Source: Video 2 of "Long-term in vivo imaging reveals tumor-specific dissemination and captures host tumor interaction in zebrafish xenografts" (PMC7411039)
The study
The authors inject human leukemic or breast cancer cells into the circulation of transparent (casper) zebrafish embryos at about 48 h post fertilization, through the duct of Cuvier, and follow the cells live by selective plane illumination microscopy (SPIM).

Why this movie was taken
It is one of two whole-embryo overview movies, one per cancer cell type. Top: vessel marker alone (grey). Middle: injected tumour cells alone (grey). Bottom: merge, vessels green, tumour cells magenta. The colours fit CM-DiI-labelled MDA-MB231 breast cancer cells in a Tg(kdrl:EGFP) embryo, but the files have no descriptive caption and the colours could be assigned; the alternative is OCI-AML3_eGFP leukemic cells in a Tg(kdrl:Hsa.HRAS-mCherry) embryo. Head left, tail right. Embryo kept at 33 °C, stitched 7x views. Printed clock 00:00:00 to 13:03:00 h, 262 frames, so about 3 min apart if evenly spaced (methods state 10 min). Time since injection is not given. The scale bar has no printed length (500 µm in a similar figure).

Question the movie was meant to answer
Where are the injected cells in the embryo, and does the position of each change over time?

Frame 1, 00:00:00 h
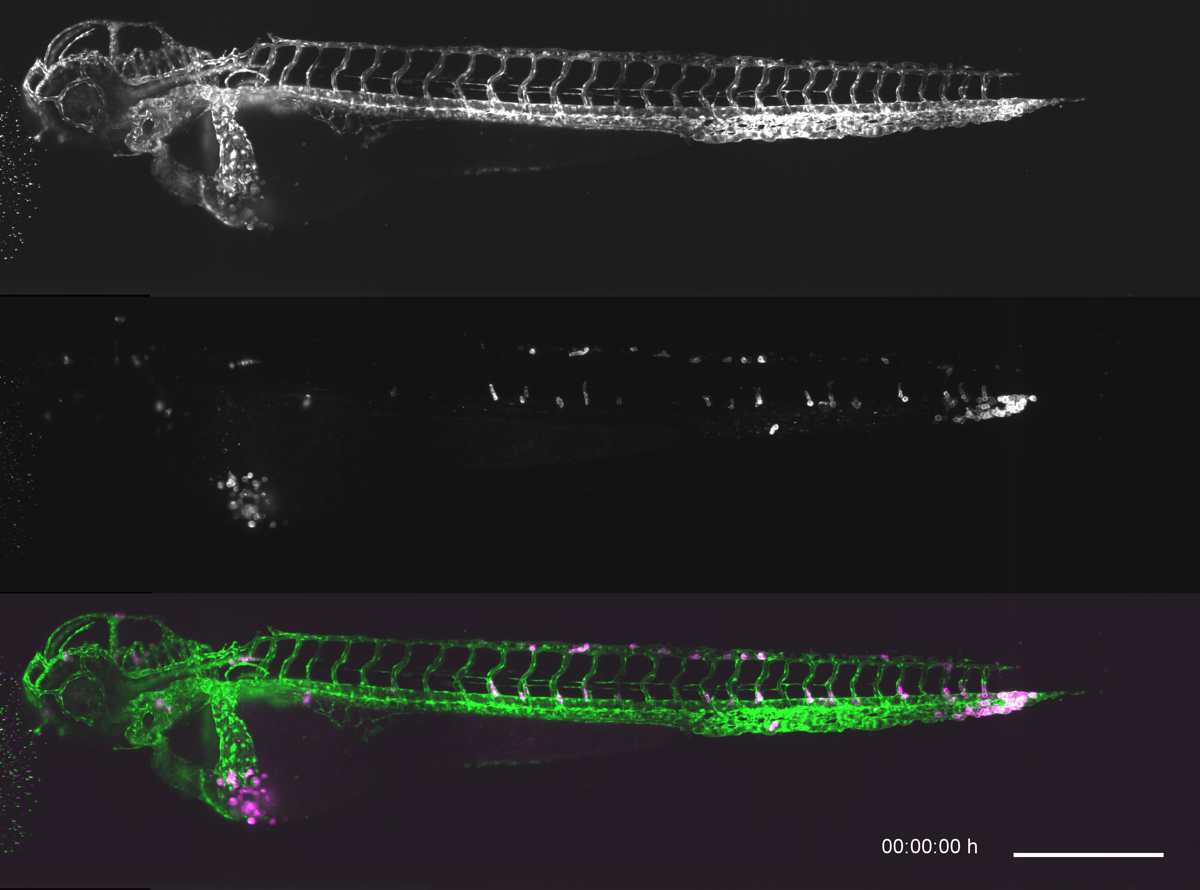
The embryo's closed circulation acts as both delivery route and sieve for injected human cells. Normally the heart pumps blood into the dorsal aorta. Blood returns through the caudal vein at the tail tip, or climbs intersegmental vessels to the dorsal longitudinal vessel and drains back by other segmentals. The posterior cardinal veins and ducts of Cuvier then carry it to the heart. The endothelial marker outlines this circuit, including the honeycombed caudal venous plexus, which houses blood stem cells at this age. Tumour cells entering through the duct should pass the heart and travel until they lodge, adhere or leave the vessel. The movie asks which of them stay put.

Dissemination has already happened. A rounded group remains at the yolk-side end of the duct, probably near the injection site, while others occupy segmental vessels, the dorsal vessel and, sparsely, the head. The largest mass packs the tail end, where the aorta turns into the vein. Rod-shaped cells at the aortic ends of segmentals appear moulded to narrow lumens, suggesting size-limited trapping, although adhesion could contribute. The broad plexus holds few cells. One frame cannot show whether any cell is moving or outside a vessel; the cells fit breast cancer, but their identity is unconfirmed.

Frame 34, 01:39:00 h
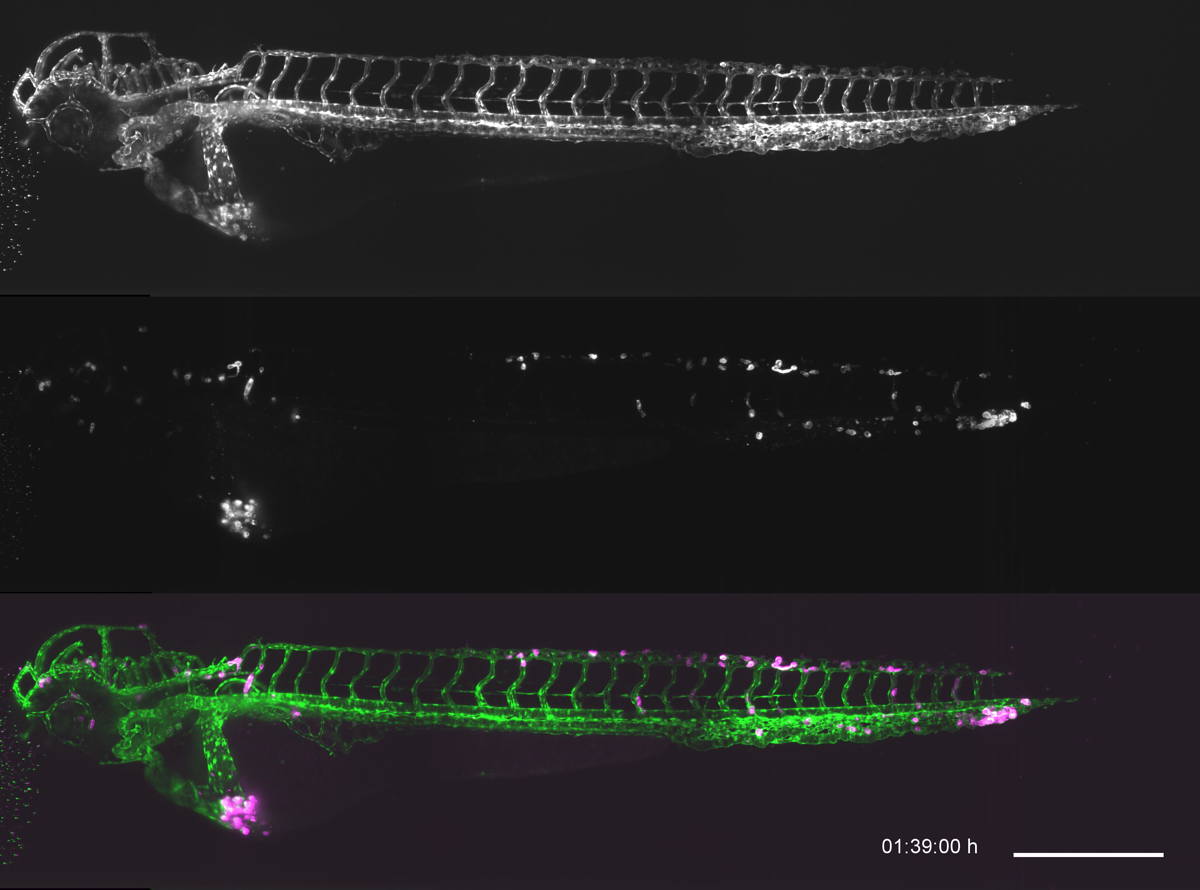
Blood pressure is squeezing the wedged cells up the trunk segmentals, so most of them were delayed rather than permanently arrested. In mid-trunk, one rod slides up within its segmental by 00:09 and a rod lies in the dorsal vessel above it by 00:12. A second rod waits until 00:45, climbs the upper segmental from 00:48 and joins the dorsal vessel by 00:57. Long waits and ascents of minutes fit arterial pressure moulding a deformable cell through a narrow lumen better than crawling. By the end the original mid-trunk row has cleared, while cells remain along the dorsal longitudinal vessel and build up around the hindbrain-trunk junction, where one rod fills an anterior segmental.

Cells also appear for single frames almost throughout, including a long streak along the ventral plexus at 00:33, so many are still circulating. The tail-tip mass has lost its headward fringe, and scattered cells now occupy the caudal plexus, consistent with release into venous return, though other vessels could supply them. A cell just below the anterior aorta keeps its place, so some arrest is firm. The duct group stays and packs tighter as the duct narrows by about a third; remodelling or cell-cell adhesion could explain the packing.

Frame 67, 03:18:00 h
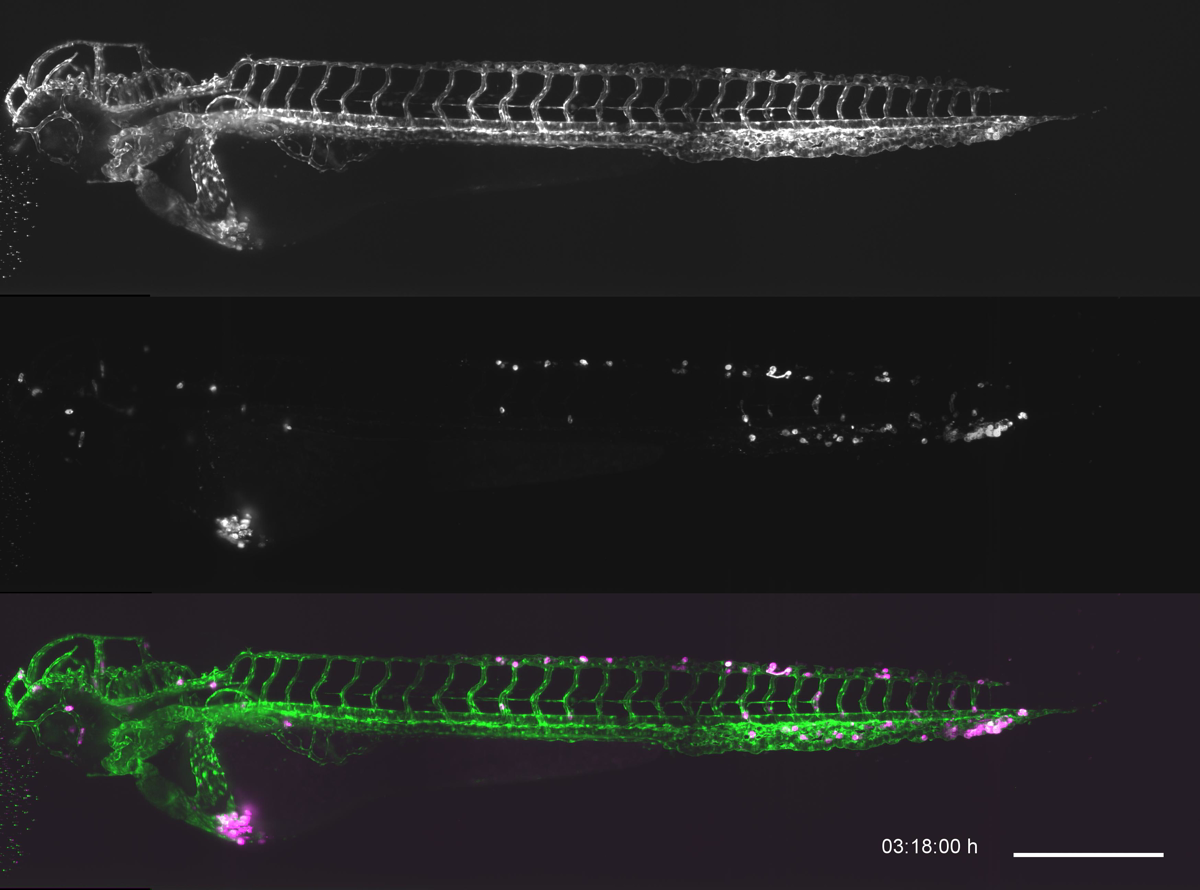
The circulation is now sorting the tumour cells into a transient pool and a slower one. The cluster at the hindbrain-trunk junction, including the rod filling an anterior segmental, disperses within about 15 minutes, so that build-up was a passing blockage. Mid-trunk segmentals also lose a rod, then catch a new cell near a lower end at about 02:06 that is still there at the end. Blood pressure can probably dislodge even a cell that fills a narrow lumen. A streak along the anterior axial vessels at 03:15 shows that some cells still travel freely, though single-frame appearances are now rarer than in the first hours.

In the rear dorsal vessel, a looped, elongated group largely holds while fainter cells ahead of it regroup by about 02:48. The duct group and the cell below the anterior aorta also hold. More cells now line the caudal plexus, and several creep headward relative to the endothelium, the direction of venous return, so arrest there is not absolute. Slow flow and adhesion could both favour retention; tumour cells also arrest in this plexus in other zebrafish work (PMC8222393). The overview cannot separate those causes or show extravasation. The duct no longer narrows, yet its group keeps tightening.

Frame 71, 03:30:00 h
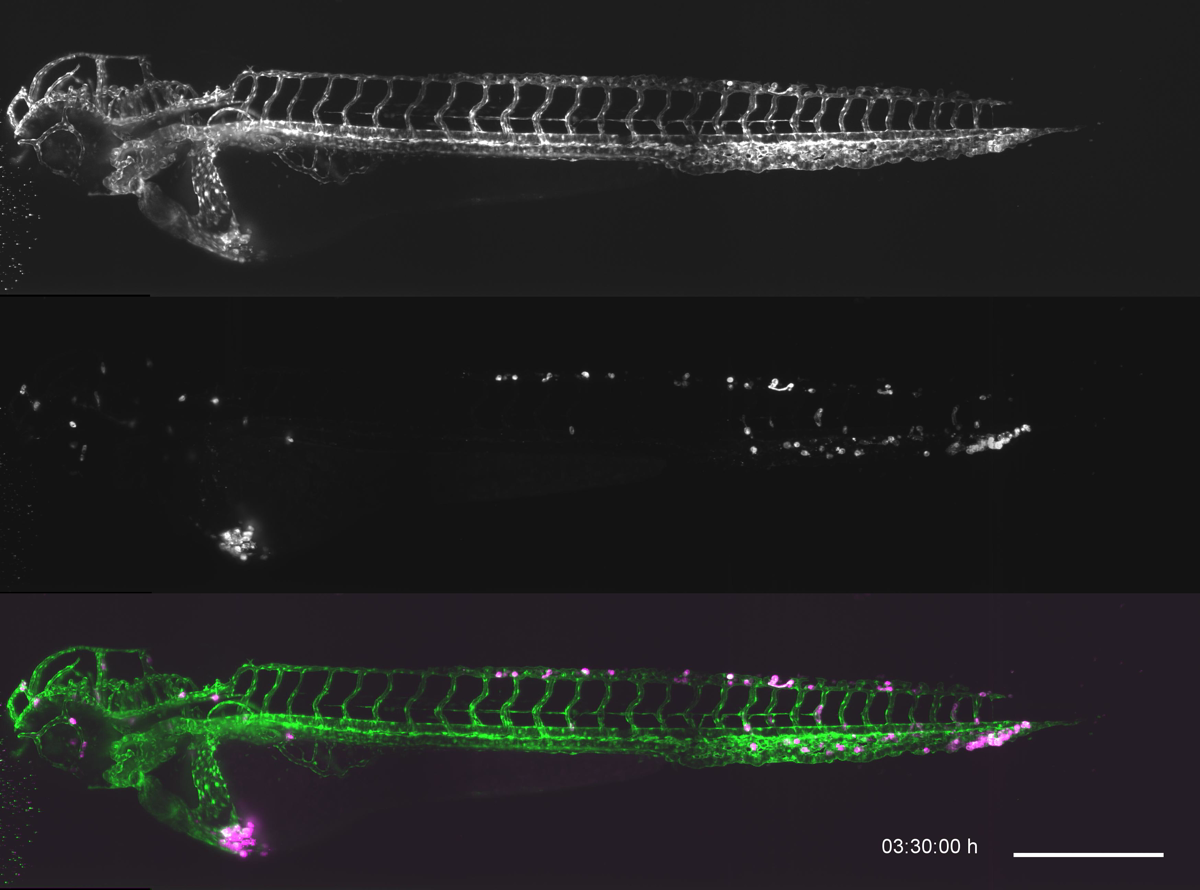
The mobile pool is still turning over while most lodged cells hold. Of the two tumour cells near the lower ends of mid-trunk segmentals, the one closer to the head, in place since about 02:06, leaves after some 75 minutes. By 03:24 a cell of its size sits high in the same segmental and by 03:27 it reaches the dorsal vessel, so arterial pressure most simply pushed it up; by 03:30 it can no longer be told from the cells already there. The other stays. This again suggests that narrow lumens delay cells rather than arrest them.

At 03:27 a faint signal stretches along the axial vessels at the front of the caudal plexus, and it is absent before and after. It lies at the level of the dorsal aorta, above the wall between aorta and vein, so it is probably a tumour cell carried in arterial blood and smeared during acquisition. Flow still transports some cells hours into the recording.

Cells in the plexus, the looped group in the dorsal vessel and the duct group barely change. The tail-tip mass now reaches the formerly separate cell at its rear, perhaps by local shifting or new arrivals.

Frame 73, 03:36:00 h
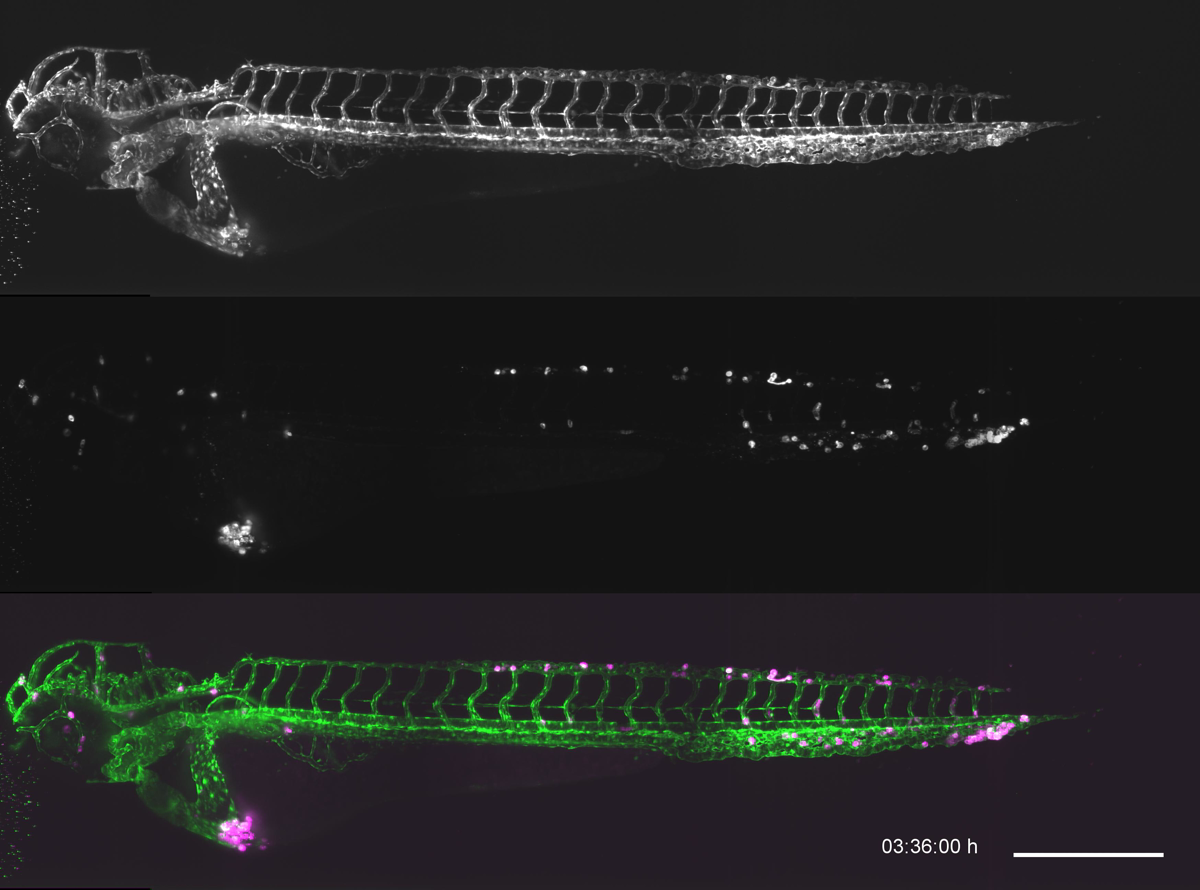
Blood flow is still delivering tumour cells to narrow vessel ends while the slower pool holds. By 03:33 a tumour cell sits near the lower end of a mid-trunk segmental, just headward of the one that kept its cell, and it is still there at 03:36. This segmental lies between that one and the one whose cell had climbed away, so a third neighbouring vessel is now catching cells; narrow segmental ends along this stretch act as temporary traps. A newly delivered cell is the simplest explanation, but a cell slipping back or being briefly missed is possible, and whether the vessel carries blood up or down cannot yet be told.

At 03:36 a short, faint, elongated signal appears along the axial vessels ahead of the caudal plexus, where none was visible three minutes earlier. It lies at the level of the aorta, so it is probably another cell passing or briefly slowed in arterial blood.

The looped group in the dorsal vessel, the plexus cells, the tail-tip mass and the duct group barely change, which fits firmer retention, though six minutes is a short test.

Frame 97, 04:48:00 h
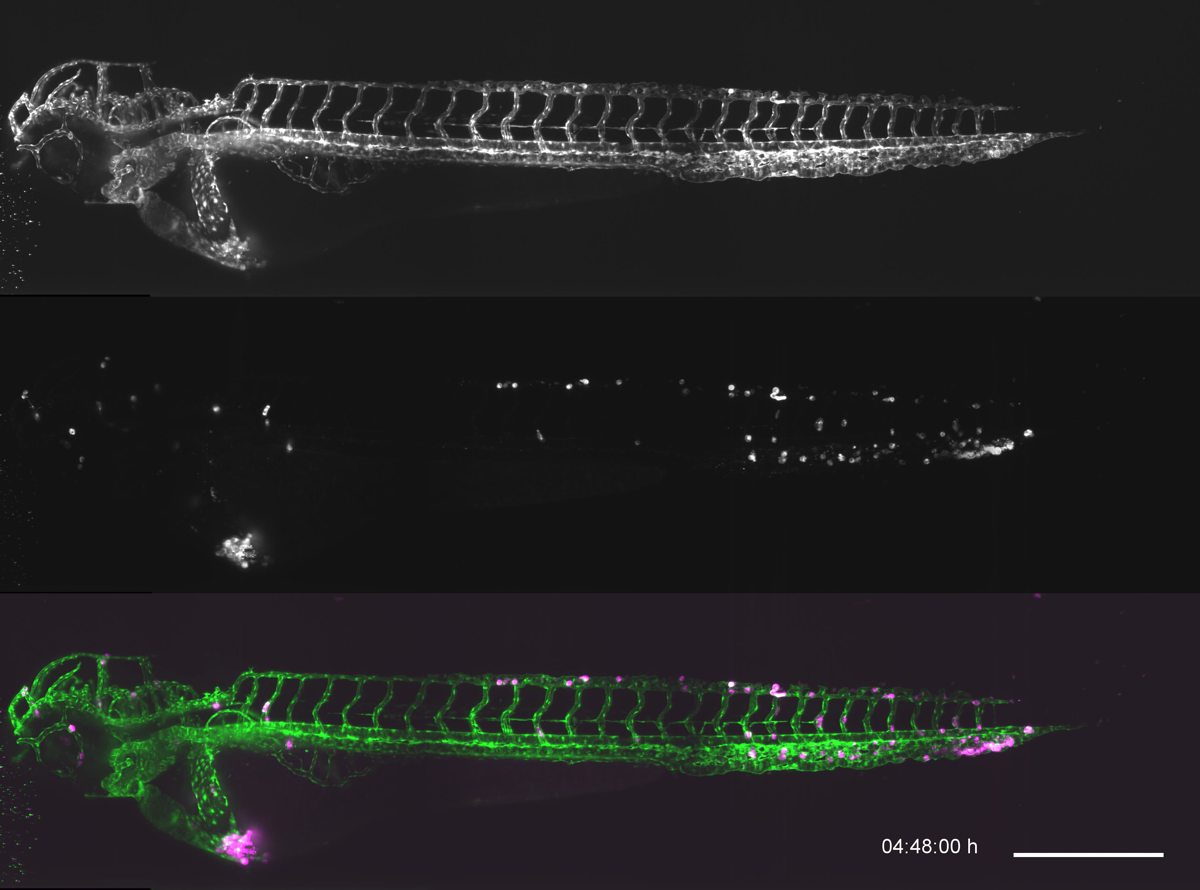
Tumour cells are still passing through narrow segmental vessels, and one segmental shows a cell leaving toward the vein. In the vessel that caught a cell by 03:33, that cell disappears between 04:06 and 04:09, while a cell at the vessel's dorsal end stretches into the lumen through 04:39. By 04:42 that dorsal rod is gone and a rod lies near the lower end. Most simply, blood draining from the dorsal vessel squeezed the cell down, with slow entry and fast passage. This segmental is then venous, although left and right vessels overlap in this view.

The neighbouring lower-end cell leaves by 03:42, and a cell appears beside the top of its segmental by 03:54, perhaps the same one after climbing. An anterior segmental catches a bright cell at its base by 04:21; it moves into the lumen by 04:30 and remains there, with a smaller body behind it.

The looped dorsal-vessel group keeps its place but becomes compact after 04:36, so retained cells still change shape, through contraction or altered flow. Several plexus cells and the headward edge of the tail-tip mass creep headward relative to their vessels, so the caudal pool is slowly loosening. The duct group and the cell below the anterior aorta remain.

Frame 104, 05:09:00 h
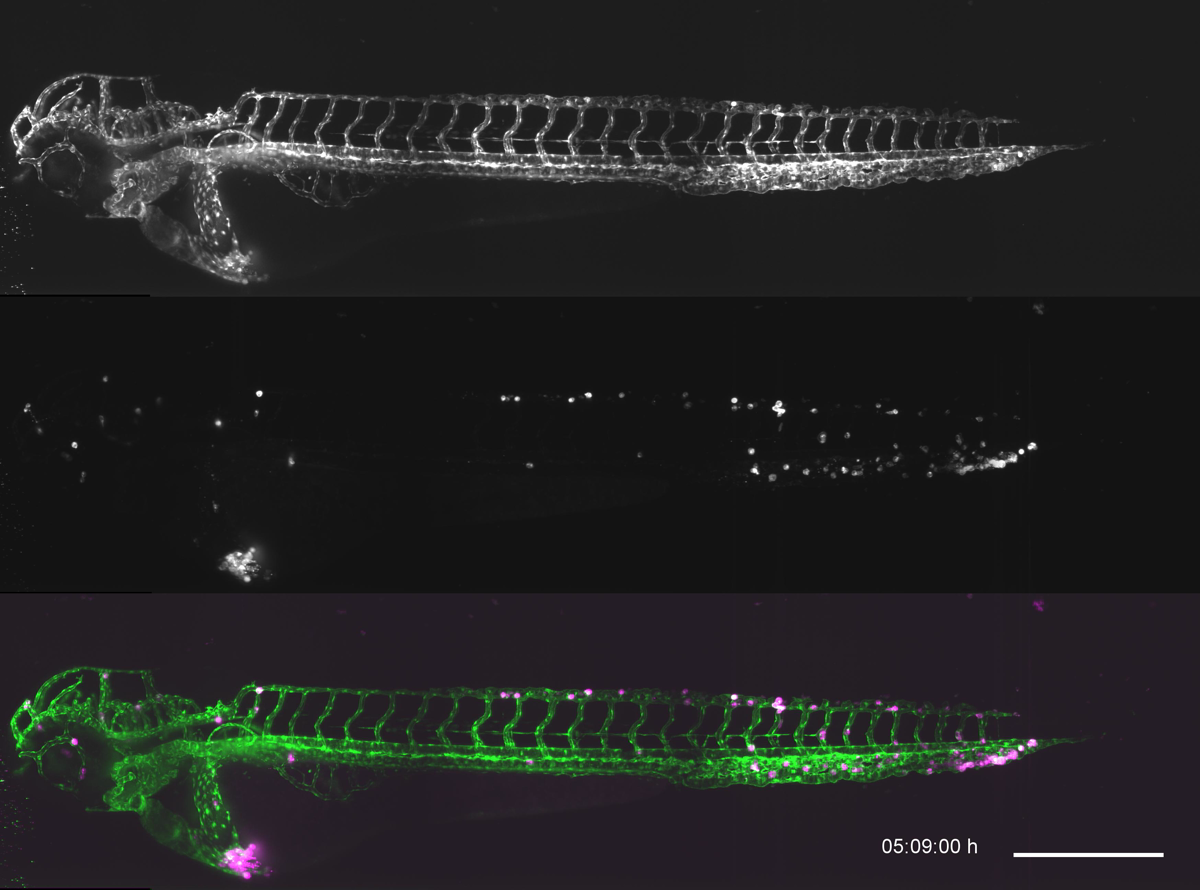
Blood flow is moving tumour cells through segmentals in opposite directions, as expected if some are arterial and others venous. The rod in the anterior segmental climbs and reaches the dorsal vessel by 04:51, within three minutes, then shifts headward along it and stops over the top of the next segmental, the foremost one. A smaller body follows the same path: it climbs behind the rod through 04:57, and by 05:03 it lies below the rod in the upper part of the foremost segmental, descending. So the rear vessel of this pair appears arterial and the foremost one venous.

The mid-trunk rod holds through 04:54, then moves down and headward and rounds up beside the axial vessels by about 05:03. This continuous descent strengthens the reading that its segmental drains to the vein, although the overview cannot show whether the cell has entered the cardinal vein or sits at its mouth. Its rounding suggests release from confinement.

The looped dorsal-vessel group, probably several cells, changes shape without leaving. Most plexus cells and the duct group stay put relative to their vessels, while a fainter part of the tail-tip mass spreads slowly headward.

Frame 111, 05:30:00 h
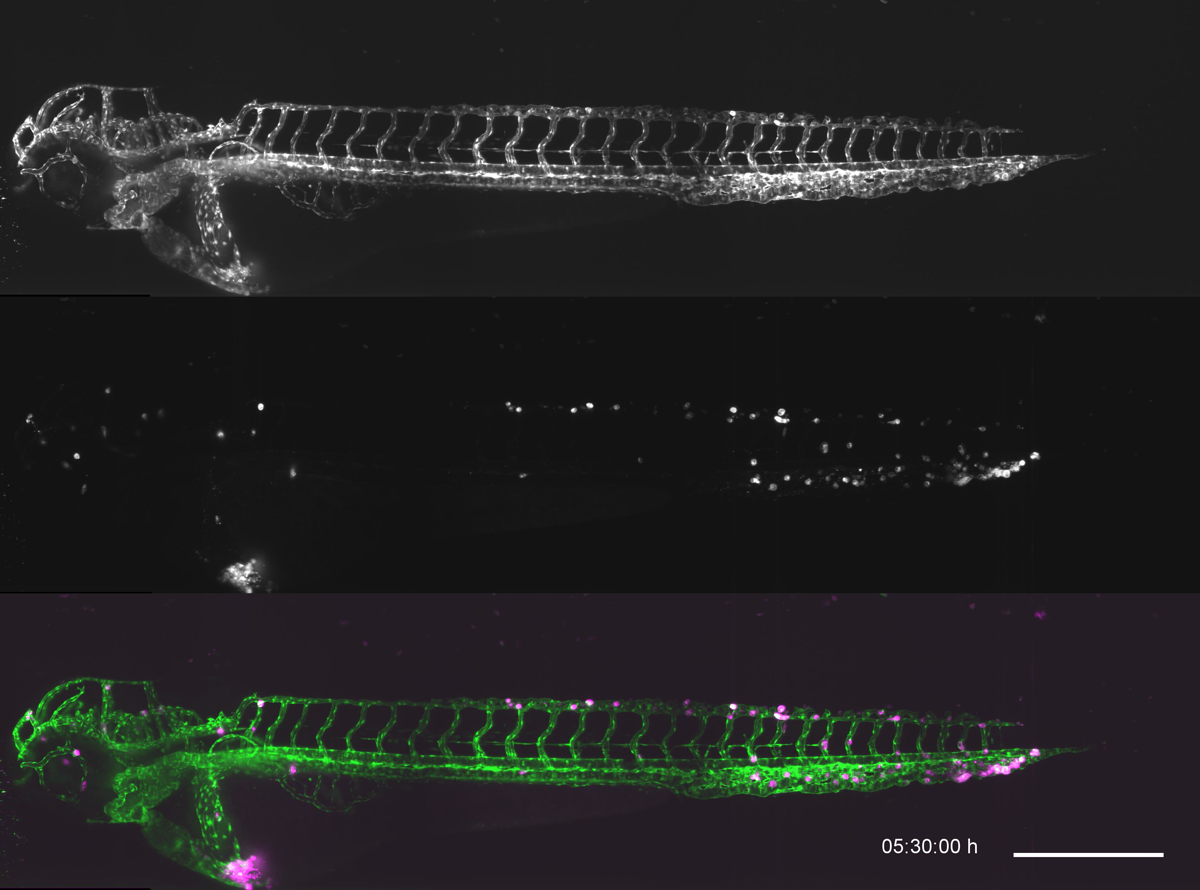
The tumour cells that left the segmentals now move only briefly, then stay. The mid-trunk cell that descended slips slightly headward by about 05:12, then holds for some 18 minutes and looks smaller and flatter along the axial vessels. Free flow would have carried it off, so it is probably adhering to endothelium or caught at the vein's mouth. Its earlier rounding was therefore not full release.

The bright cell at the front of the dorsal vessel stays over the top of the foremost segmental, while the smaller body that came by the same route moves down that vessel until about 05:15, then stops. Its descent fits venous drainage there, and the bright cell above may now partly block the inflow.

Two neighbours in the mid-trunk dorsal vessel draw closer between 05:18 and 05:24, and the looped group again changes shape in place. The duct group and most plexus cells hold. The tail-tip mass keeps its core, but a fainter cluster at its headward end continues to slide headward along the vein, so this pool is slowly fraying.

